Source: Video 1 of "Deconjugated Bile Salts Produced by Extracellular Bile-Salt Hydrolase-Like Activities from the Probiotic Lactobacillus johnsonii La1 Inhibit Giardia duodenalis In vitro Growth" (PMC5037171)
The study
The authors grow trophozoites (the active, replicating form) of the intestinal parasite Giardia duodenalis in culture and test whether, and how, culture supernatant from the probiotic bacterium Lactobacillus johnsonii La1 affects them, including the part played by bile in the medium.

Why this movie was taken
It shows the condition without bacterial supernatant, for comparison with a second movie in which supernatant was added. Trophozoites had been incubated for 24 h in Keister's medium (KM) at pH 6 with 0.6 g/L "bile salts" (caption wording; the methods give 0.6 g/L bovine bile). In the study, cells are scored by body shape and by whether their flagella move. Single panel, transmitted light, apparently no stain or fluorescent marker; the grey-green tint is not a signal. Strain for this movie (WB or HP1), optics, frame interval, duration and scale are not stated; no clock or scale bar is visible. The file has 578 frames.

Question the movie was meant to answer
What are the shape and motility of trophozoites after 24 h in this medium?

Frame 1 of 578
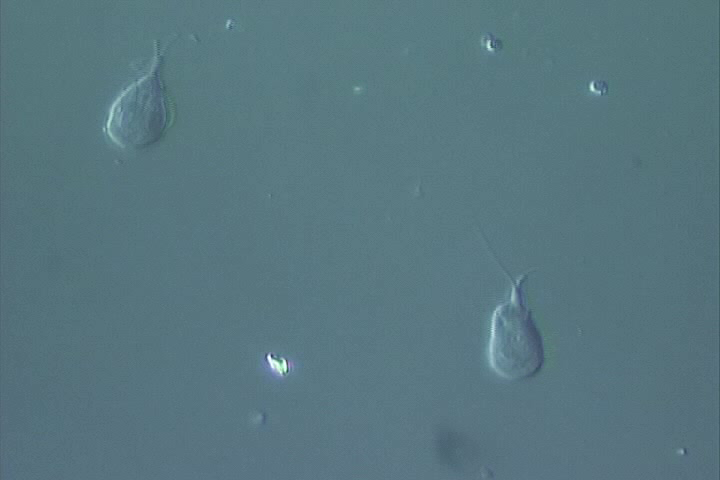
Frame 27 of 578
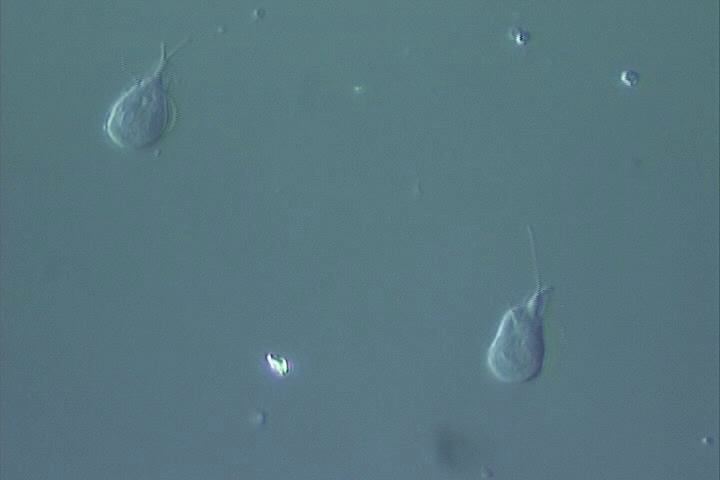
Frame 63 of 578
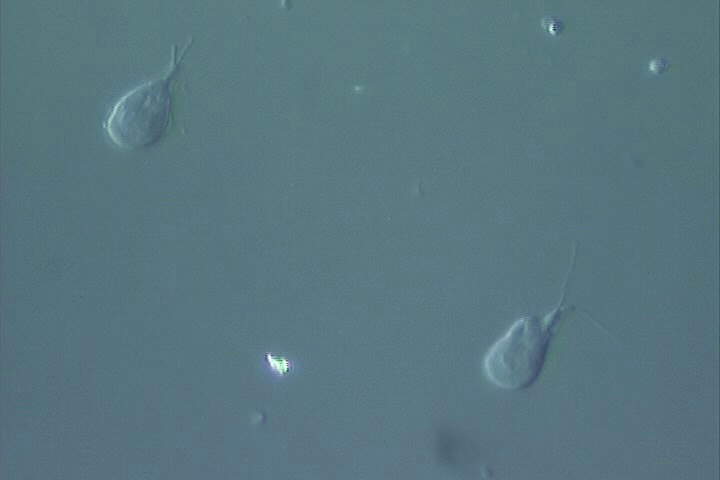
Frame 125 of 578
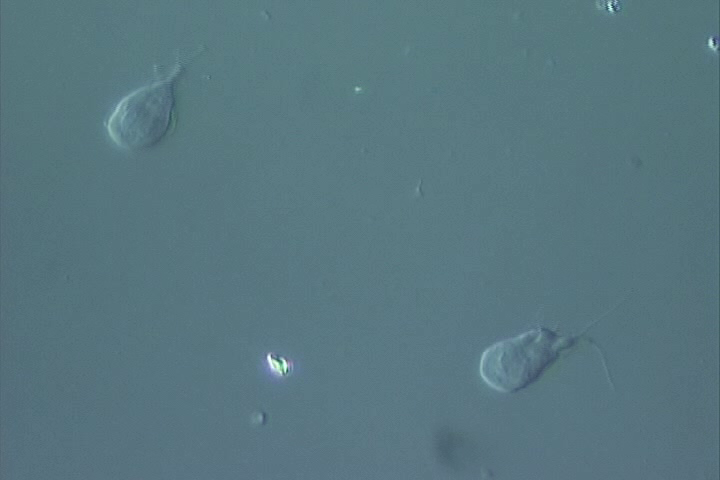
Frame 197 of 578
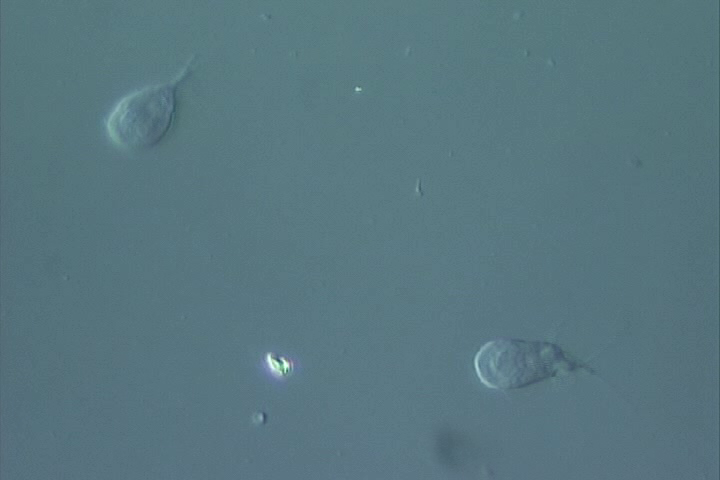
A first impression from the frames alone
One trophozoite rotates about 240° in a single direction, through flow alignment and on to nearly upstream. Seen: the tail swings the same way throughout while the front rim counter-swings, and the body neither leaves nor reverses. The turn slows near alignment with the drift (about 130-200) but continues past it, square across the drift (about 390-410) and then against it. Established: a tethered passive body should settle downstream, and the Giardia disc and flagellar arrangement are chiral. Inference: the cell makes a sustained, one-handed torque on a grip that can rotate, perhaps from unequal flagellar activity on its two sides, perhaps with a wall effect. The background does not predict steady spinning on the spot. Only one cell does it, so handedness is untested.

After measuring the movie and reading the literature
A held Giardia cell slowly turns one way
One live Giardia cell held in place in a gentle current turned about 234 degrees clockwise without turning back, well past the direction the measured current would hold it in, so its own beating flagella probably drive the turn, although this was not tested directly.

The tests that would settle the cause could not be run: flagellar arrest, still medium, a single dead cell, contact imaging, and flow right beside the cell. The claim rests on 1 of 2 cells in one movie.

Giardia holds surfaces with a ventral disc while its flagella go on beating. Here two pear-shaped live trophozoites sit in a slow current, and the right one turns steadily about a point near its front. It turned about 234° clockwise, and all 12 successive 48-frame steps had the same sign. Fixed debris and shadow stay within a pixel. The pivot is ahead of the centroid and to one side of the midline, and the body creeps forward, the geometry of a very tight circular path.

The measured flow does not explain it. Particles drift towards about 18°. A weathervane would stop there; this cell went about 164° past, still clockwise in 211 of 211 samples. A passive torque fits worse than a constant turn, and measured in-plane flow rotation is about a hundred times too small. Against this, no certain particle passed within 200 px of the cell, the grip creeps, and the body is not strictly rigid. The turn does slow near alignment, but flow torque predicts slowing square across the flow instead, so a flow effect on the rate is not shown.

The first reader missed that the left cell also turns clockwise, about 55°, with 3 of 12 steps reversed, ending near the flow direction. It may be passive, like flow-chamber cells that orient upstream under strong flow. In Video S2 one clump of cells scored as dead does not rotate in faster drift, a weak control because they hold each other.

I infer that flagellar beating drives the turn on a contact that can rotate. Unequal beating on the two sides is not supported: the more active flank switches while the direction does not, though DIC shading confounds this. Handedness is untested.

The paper uses the movie for shape and motile flagella, after chilling cells to dislodge them; its growth figures show only counts and inhibition. Circular surface movement and beating while attached are known in Giardia, and tethered rotation is measured in sperm. What is left as new is one slow anchored turn past flow alignment. The 2001 swimming paper was not readable.

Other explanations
1. Passive flow alignment (weathervane): about 5% for the right cell (211 of 211 samples past alignment still clockwise). About 50% for the left cell, which ends near the flow direction, though it also creeps forward.

2. Local swirl or wall shear beside this cell: about 12%. The particle field shows almost no in-plane rotation, but nothing certain was tracked within 200 px of the cell, and depth was not sampled.

3. Slipping or changing grip that resets a passive pivot: about 10%. The pivot creeps about 10 px and body width changes; yet all 12 steps are clockwise.

4. Stage motion, splice or editing: under 1%.

5. Intrinsic one-handed torque from the chiral disc or flagella: about 5-10%, as a sub-case of the active explanation. Untested: one cell past alignment, facing side unknown.

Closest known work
NEAREST: PMC8805028 (opened). Giardia swims in circular tracks over epithelium with intermittent attachment, and flagella keep beating while attached; it cites earlier circular pre-attachment movement on glass steered by bending of the caudal region, and finds no net clockwise or anticlockwise tendency. Same: curved surface movement, beating while attached. Left as new here: one slow, anchored turn about an off-midline front point, continuing past flow alignment.

PMC2238710 (opened): in a flow chamber, attached Giardia under strong flow "first oriented upstream into the flow", then detached. Matches the left cell; the right cell turns through this orientation.

PMC3150270 (opened): staged attachment with skimming; anterior flagella proposed to drive rotational movements. No sustained in-place rotation in the passages read.

PMC5680276 (opened): human sperm tethered by the head rotate about the tether through an asymmetric beat, 0-0.5 Hz. Same kind of mechanism, different cell.

PMC9089883 (opened): flow-chamber sliding and the flange in attachment; no rotation in the passages read.

"How Giardia swim and divide" (2001) was not found in the open collection; an id tried from memory was not available.

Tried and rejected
- Stage motion: rejected, fixed debris and shadow within 1 px.
- Background vorticity: rejected within the sampled field, which does not include the cell's neighbourhood.
- Passive sine-of-angle torque, free phase: rejected, fits worse than a constant turn.
- Constant turn plus flow torque: little better than constant alone, so no flow effect on rate shown.
- Persistent one-sided flank activity: not supported, the side switches, with a DIC caveat.
- First left-cell segmentation clipped the cell and sometimes flipped its axis; replaced in a check.
- Thresholded debris centroid unreliable; replaced by block matching. Block match on a faint speck unusable.
- One script failed on a library argument and was rerun.

